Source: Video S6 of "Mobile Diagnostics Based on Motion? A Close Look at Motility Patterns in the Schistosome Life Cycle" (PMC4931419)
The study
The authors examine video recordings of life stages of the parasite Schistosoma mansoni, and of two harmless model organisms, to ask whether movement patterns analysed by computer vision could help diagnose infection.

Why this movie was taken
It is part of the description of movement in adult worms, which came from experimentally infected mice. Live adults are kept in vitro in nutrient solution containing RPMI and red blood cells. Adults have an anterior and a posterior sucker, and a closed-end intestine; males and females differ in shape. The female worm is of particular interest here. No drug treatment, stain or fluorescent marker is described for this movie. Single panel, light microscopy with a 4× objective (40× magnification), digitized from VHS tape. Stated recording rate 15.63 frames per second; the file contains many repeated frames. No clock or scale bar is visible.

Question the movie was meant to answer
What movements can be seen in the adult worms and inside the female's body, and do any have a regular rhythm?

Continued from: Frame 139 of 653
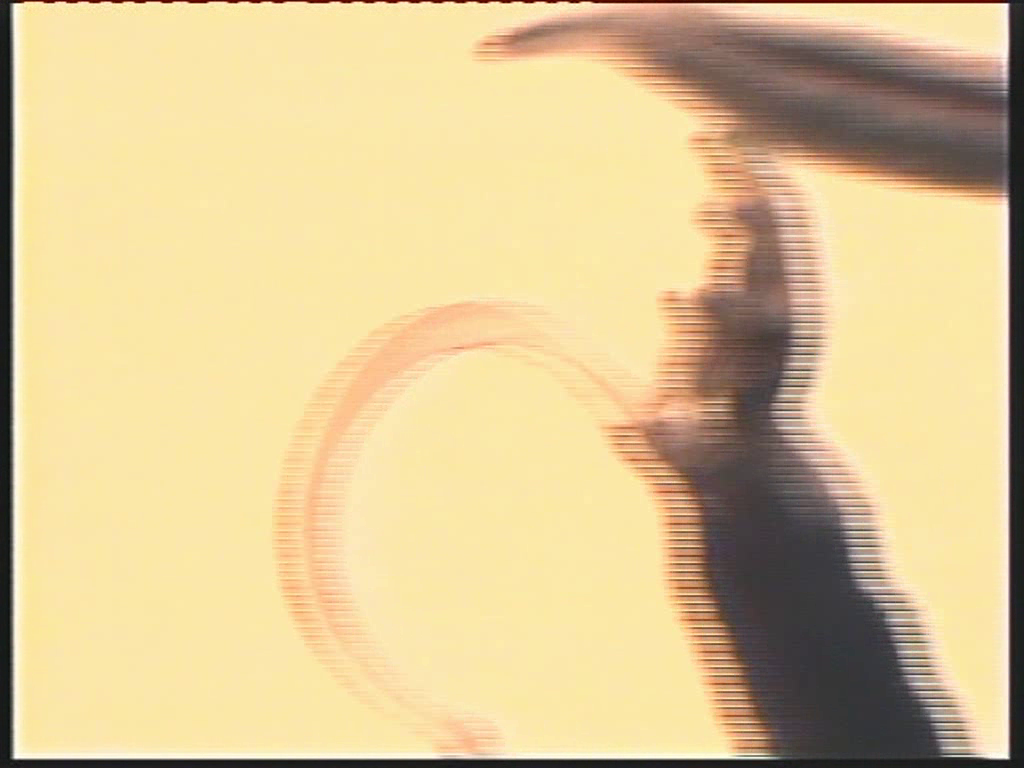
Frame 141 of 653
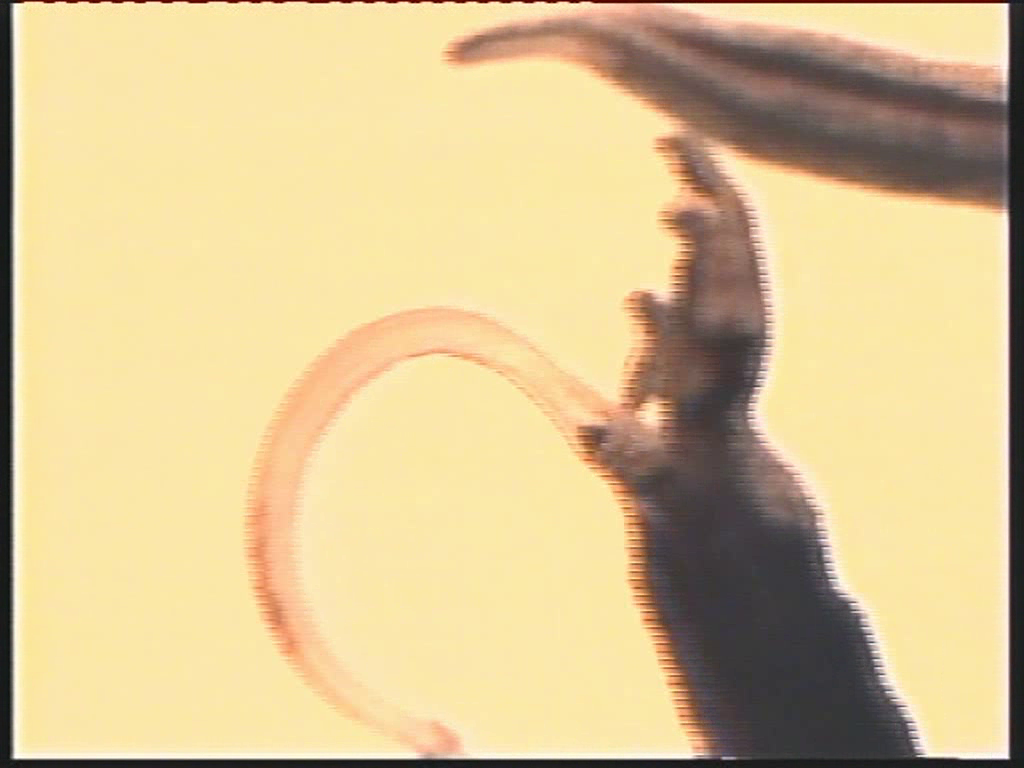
The pair and the neighbouring worm are again carried along together, with no clear movement of their own. The male's head and ventral sucker, the female's loop and her probable ventral sucker, and the neighbour's tail all shift the same way by similar distances. This continues the previous jump, so a moved stage or dish remains the best explanation, and it adds nothing to a rhythm.

As the blur eases, a clear gap shows between the stalk of the male's ventral sucker and the female where she leaves his body, so his sucker is not gripping her there. That supports the fold, not the sucker, as her anchor. The dark, blunt front that shows at her exit is probably the foremost of the gut blocks inside her. The gap was smeared before, so it need not have just opened.

The female's calibre is again visibly even, and her gut pigment reappears along the outer side of her arc, still without a travelling constriction. The neighbour's lengthwise dark band could be gut pigment or a body fold.

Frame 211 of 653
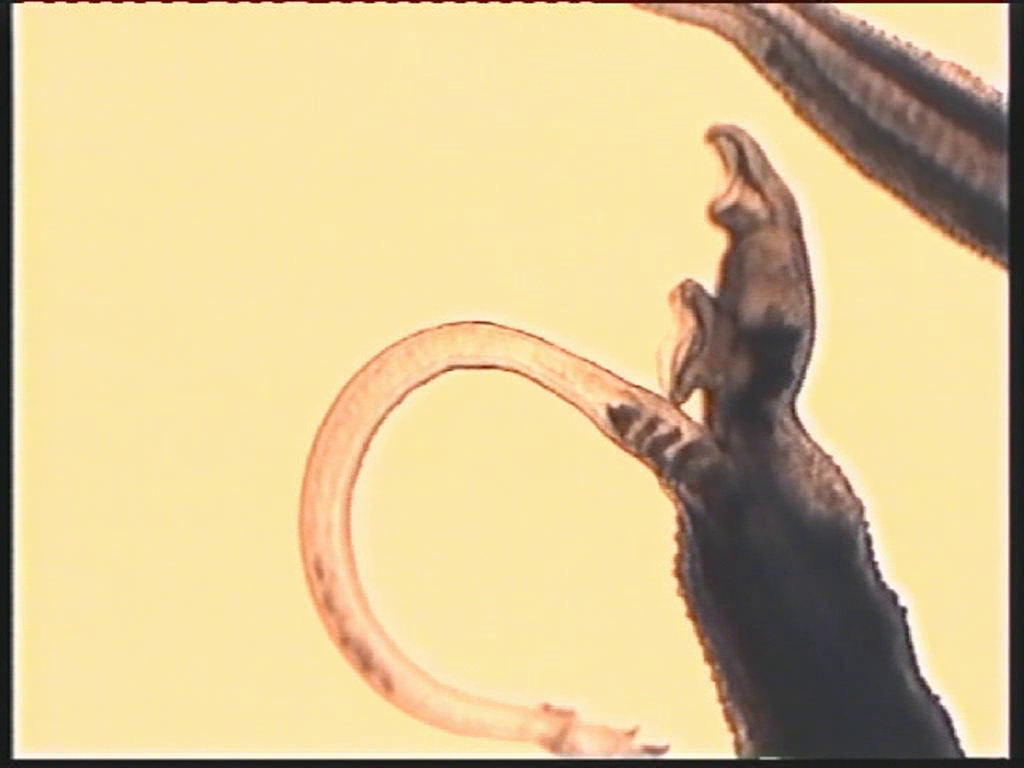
The female curls a third time, bringing her cleft head in beside the male's trunk, apparently touching or overlapping it midway, then backing off a little and holding most of the bend. Longitudinal muscle along her inner side probably shortens, then partly relaxes. With the second curl's peak lost to the jolt, three curls still cannot establish a rhythm.

The dark gut blocks at her exit, split by pale bands, come to lie slightly farther from the male's ventral sucker, so she may have slid outward or her contents moved. The smaller clumps nearer her head vary in spacing, possibly from local gut mixing, although focus changes too and no travelling wave can be followed.

The neighbour swings its trunk away, mostly early, without pulling the male's head along, so the two were probably overlapping, not attached. The male's oral sucker gapes and his pigment front stays put.

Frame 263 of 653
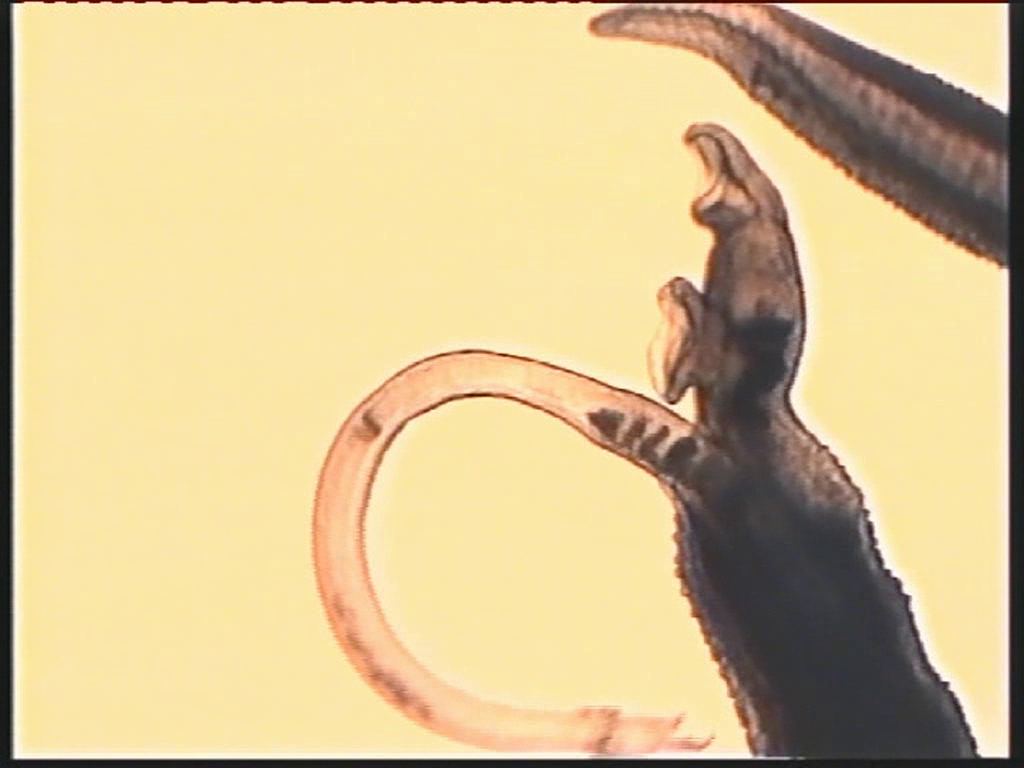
The female now moves material inside her body toward her head, the first clear internal transport in this movie. About midway through the interval, a small smudge appears just ahead of the dark gut blocks. It travels over the crest of her loop and down the far side, slowing and ending as a compact dark spot. Her loop sinks only slightly and her front pigment clumps keep their distance from her probable ventral sucker, so bending cannot explain this travel.

The smudge is probably a gut bolus pushed forward by peristalsis, which in a blind gut could mix the meal or precede regurgitation. No moving constriction is resolved, however, and the blocks remain behind, so it could lie in another channel; an egg in the uterus would also travel forward. One passage cannot establish a rhythm.

Her head reaches or overlaps the male's trunk, then backs off. The male leans slightly toward her side, his ventral sucker looking broader, while the neighbour's tail extends back into view.

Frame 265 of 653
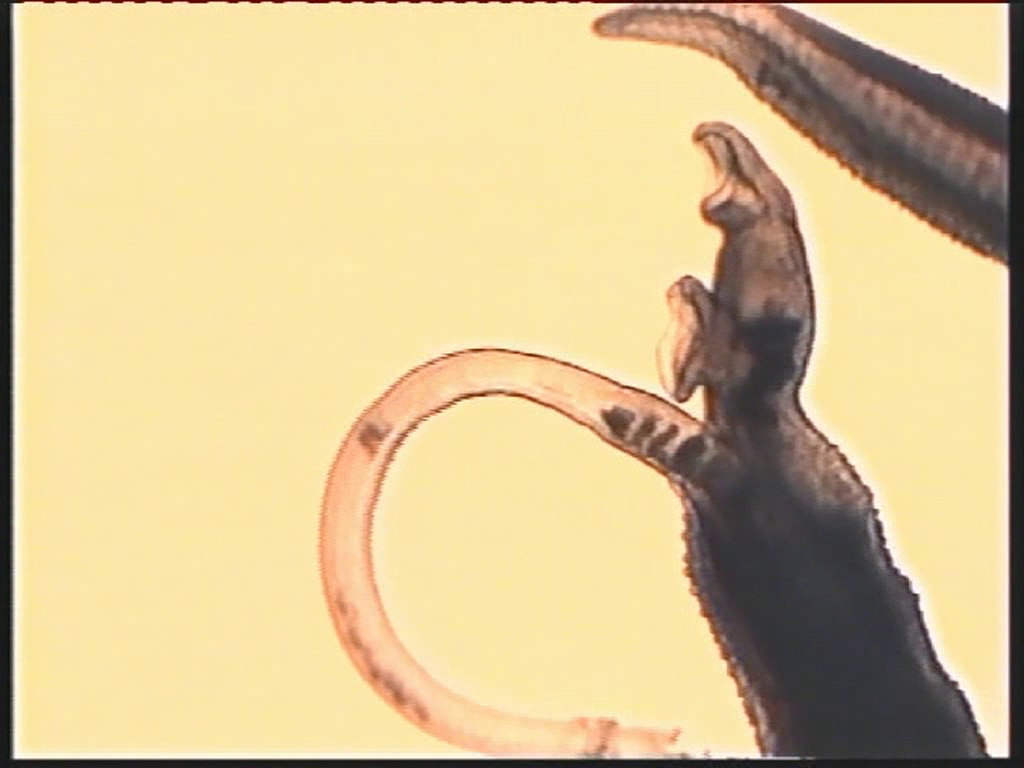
The female's internal cargo seems to creep a little farther toward her head while changing shape. The compact dark spot past the crest of her loop becomes a broader, broken patch slightly farther down the far side, although the loop itself only shifts sideways. The local gut wall could be squeezing or spreading a soft bolus, which fits fluid gut contents somewhat better than a rigid egg, but a turn or a focus change could look the same. The dark blocks near her exit stay in place relative to the male's ventral sucker and keep their pale gaps, so the gut contents are not advancing as a whole.

Her front end also opens slightly: her probable ventral sucker drops and backs away from the male's trunk, against the pair's sideways shift. Her inner longitudinal muscle is probably relaxing as the third curl eases. The male's head and trunk shift together with her loop while the neighbour shifts less, so a small view movement may contribute. This adds no second passage, and so no rhythm.

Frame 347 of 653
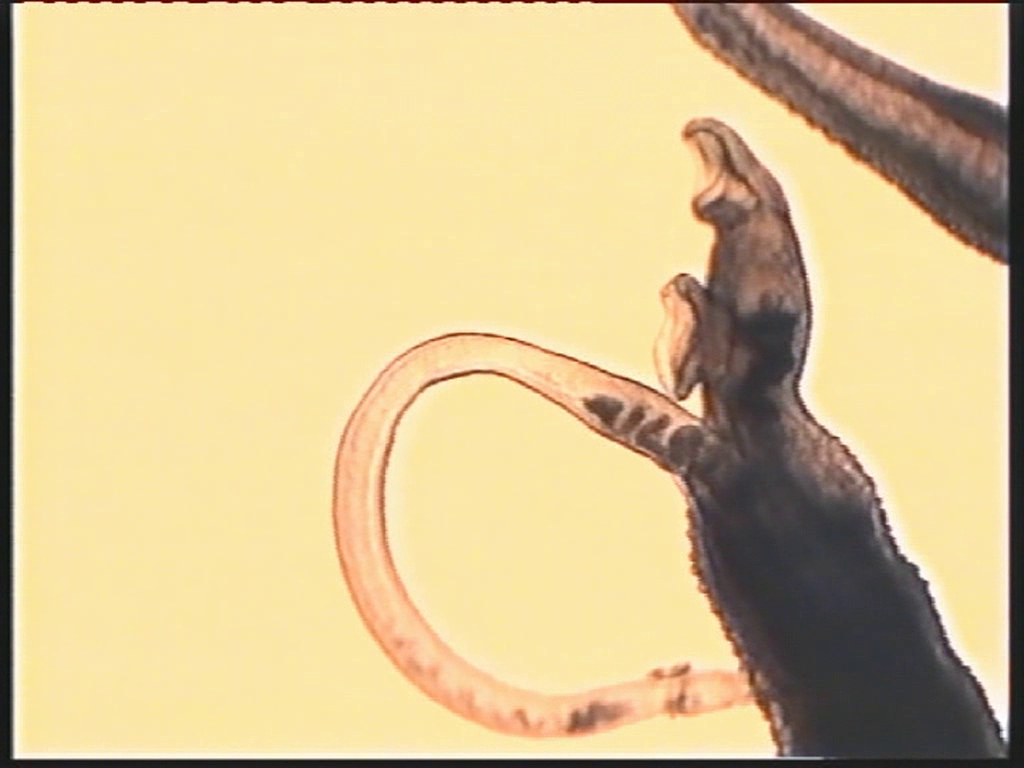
The female carries the dark bolus most of the way from the crest of her loop to just behind her probable ventral sucker, in a fairly steady forward passage. On the way it meets the pigment clumps in her front part, becomes a compact mass, then spreads into a streak, leaving fainter flecks behind. This deformation and apparent mixing favour soft gut contents over a rigid egg in the uterus. Gut-wall peristalsis is the likely driver, possibly leading to regurgitation, but no expulsion is visible. The dark blocks near her exit stay behind, and no second bolus follows, so this is one transport rather than a rhythm.

Meanwhile she curls again, bringing her open cleft head to the male's trunk and then partly out of sight at it. Her body narrows over the crest ahead of the blocks, perhaps as circular muscle squeezes and lengthens her.

The male holds nearly still, while the neighbour hooks its tail down, then withdraws it from view.

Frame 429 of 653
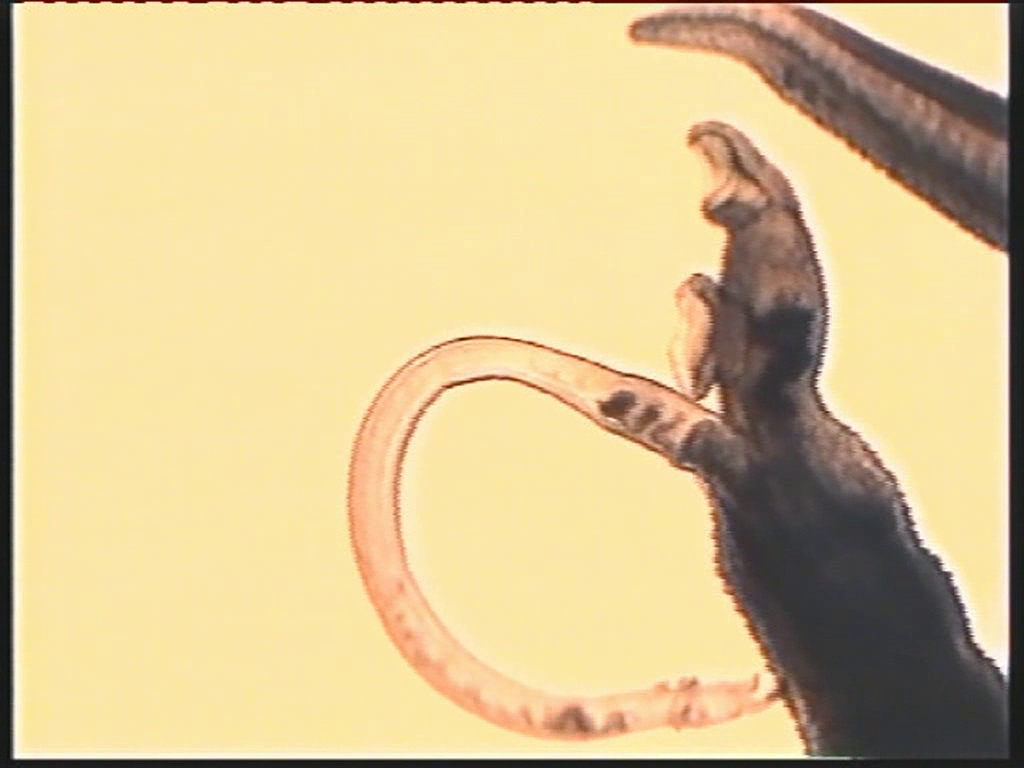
The female now shuttles gut contents both ways. Early on, the dark mass in her front part moves right up to her probable ventral sucker, stays there, then slides back toward the loop and ends farther behind the sucker than it began. Her arc hardly changes, so bending does not explain this. In schistosomes generally, the two gut branches fork near the ventral sucker, so contractions may be mixing the meal there. The return weakens the idea that this bolus was about to be regurgitated, and no expulsion is visible.

A second faint smudge also leaves the region of the blocks near her exit, about 8 s after the first by the stated frame rate, and travels over the crest and down the far side before becoming hard to separate from the front clumps. Two passages give only one interval.

The foremost block does keep a beat, although it stays in place: it draws out to a forward point and rounds up again about eight times, roughly every 11 frames (0.7 s at the stated rate). Local gut-wall squeezing is the likely cause. This is the first regular rhythm to show.

Her head edges back into view as the curl eases slightly; the male keeps his hold, and the neighbour steadily extends its tail.

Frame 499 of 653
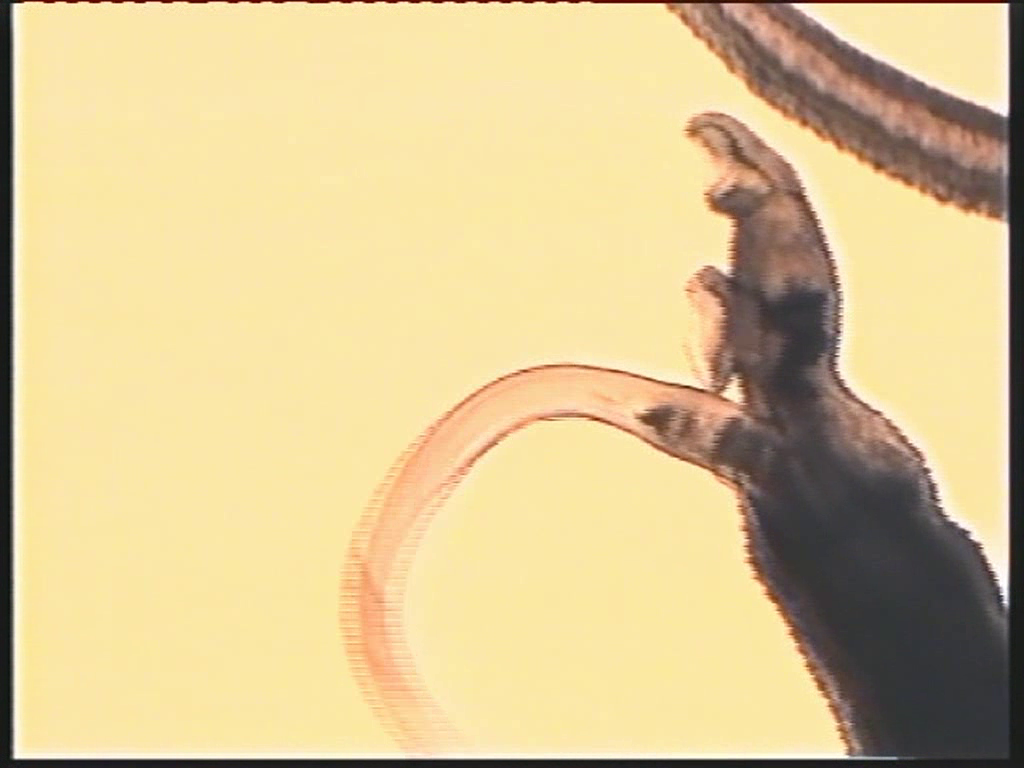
The female keeps shuttling gut contents both ways, which fits mixing of the meal in a blind gut better than one-way delivery to the mouth. With her loop almost still, the dark mass slides back from her probable ventral sucker toward the loop, compacts, then gives way to several clumps. Two stay in the bend, while a darker portion nearer the sucker moves forward again. Local gut-wall contractions probably split and reverse the contents, but none is resolved and individual clumps cannot be followed with certainty.

The foremost block near her exit keeps pulsing, tapering forward and rounding up about every 11 frames (0.7 s at the stated rate), while the block just behind it keeps its place. Only the front of this gut segment seems to be squeezed in rhythm.

She then swings her curl open abruptly, carrying her head and sucker out of view and blurring her far limb. The blocks slide back toward the male's fold as she does so, so her body also shortens: longitudinal muscle probably contracts on more than the outer side of the bend. The male keeps his hold, but his trunk shifts away from her side more than his head does. The neighbour hooks its tail down, then withdraws it quickly.

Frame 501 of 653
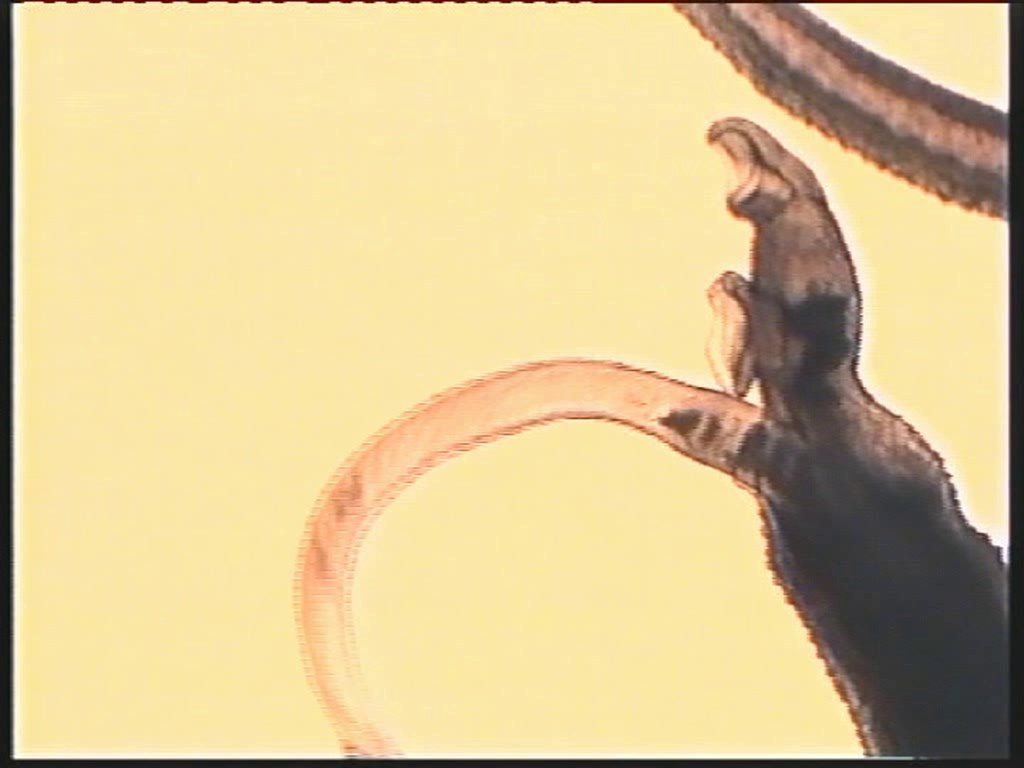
The female keeps unbending, and the male recoils with her. Her far limb sweeps outward, away from his trunk, widening the loop, while his head, ventral sucker and trunk and her exit point all shift the opposite way by nearly equal amounts. The neighbouring worm barely moves, so a stage shift cannot explain these opposed motions. Her limb pushing against the fluid may drive the unattached pair backward, although the male's own trunk muscle, farther back and out of view, could also move his front end.

Two pigment clumps reappear in the bend as blur eases, consistent with the pair that stayed there earlier, so fast unbending has not visibly swept them apart. They now lie much nearer the crest, and the stretch between them and her exit looks shorter and thicker. She is probably shortening this part with longitudinal muscle all round while she straightens, which carries the clumps closer without any gut flow.

The dark blocks near her exit keep their pale gaps and travel with the male, showing that his fold still holds her and that gut contents there are not advancing. This continues one release and adds no cycle to a rhythm.

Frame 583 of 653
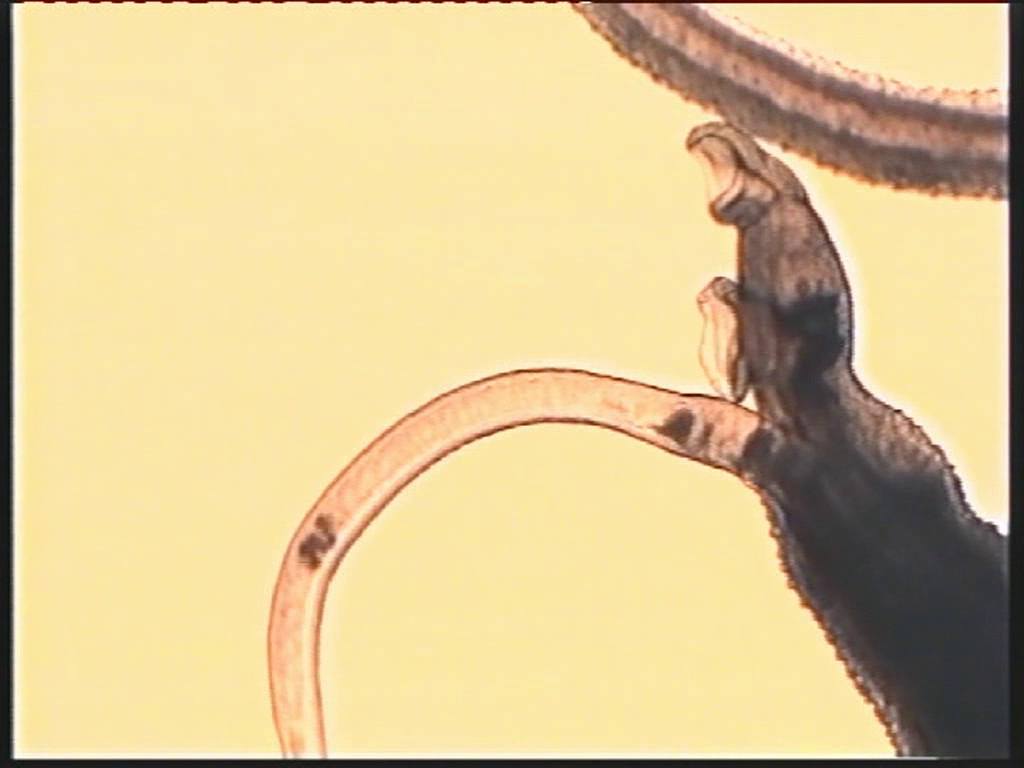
The female sweeps the scattered contents of her front gut backward into one mass, another step in mixing the meal. Early on, a row of narrow clumps split by pale bars lies just past her crest, with a separate dark spot beside her ventral sucker. Her shortened body first stretches out again; the row moves forward only as far as the tissue around it, so it is carried, while the spot falls behind the advancing sucker. The spot then travels back toward the row, which now stays in place, runs into it and takes up its clumps one after another until a single compact mass remains. A contraction moving away from her head is the likely driver, and the bars may mark wall folds, though no constriction is resolved.

The foremost block near her exit stays in place and keeps tapering and rounding up, about every 12 frames (0.8 s at the stated rate). No third forward passage from the blocks is visible.

Her fast unbending ends early, and her far limb later swings back slightly. The male keeps his hold and open mouth, while the neighbour hooks its tail briefly into view, withdraws it and bows its trunk toward his head.

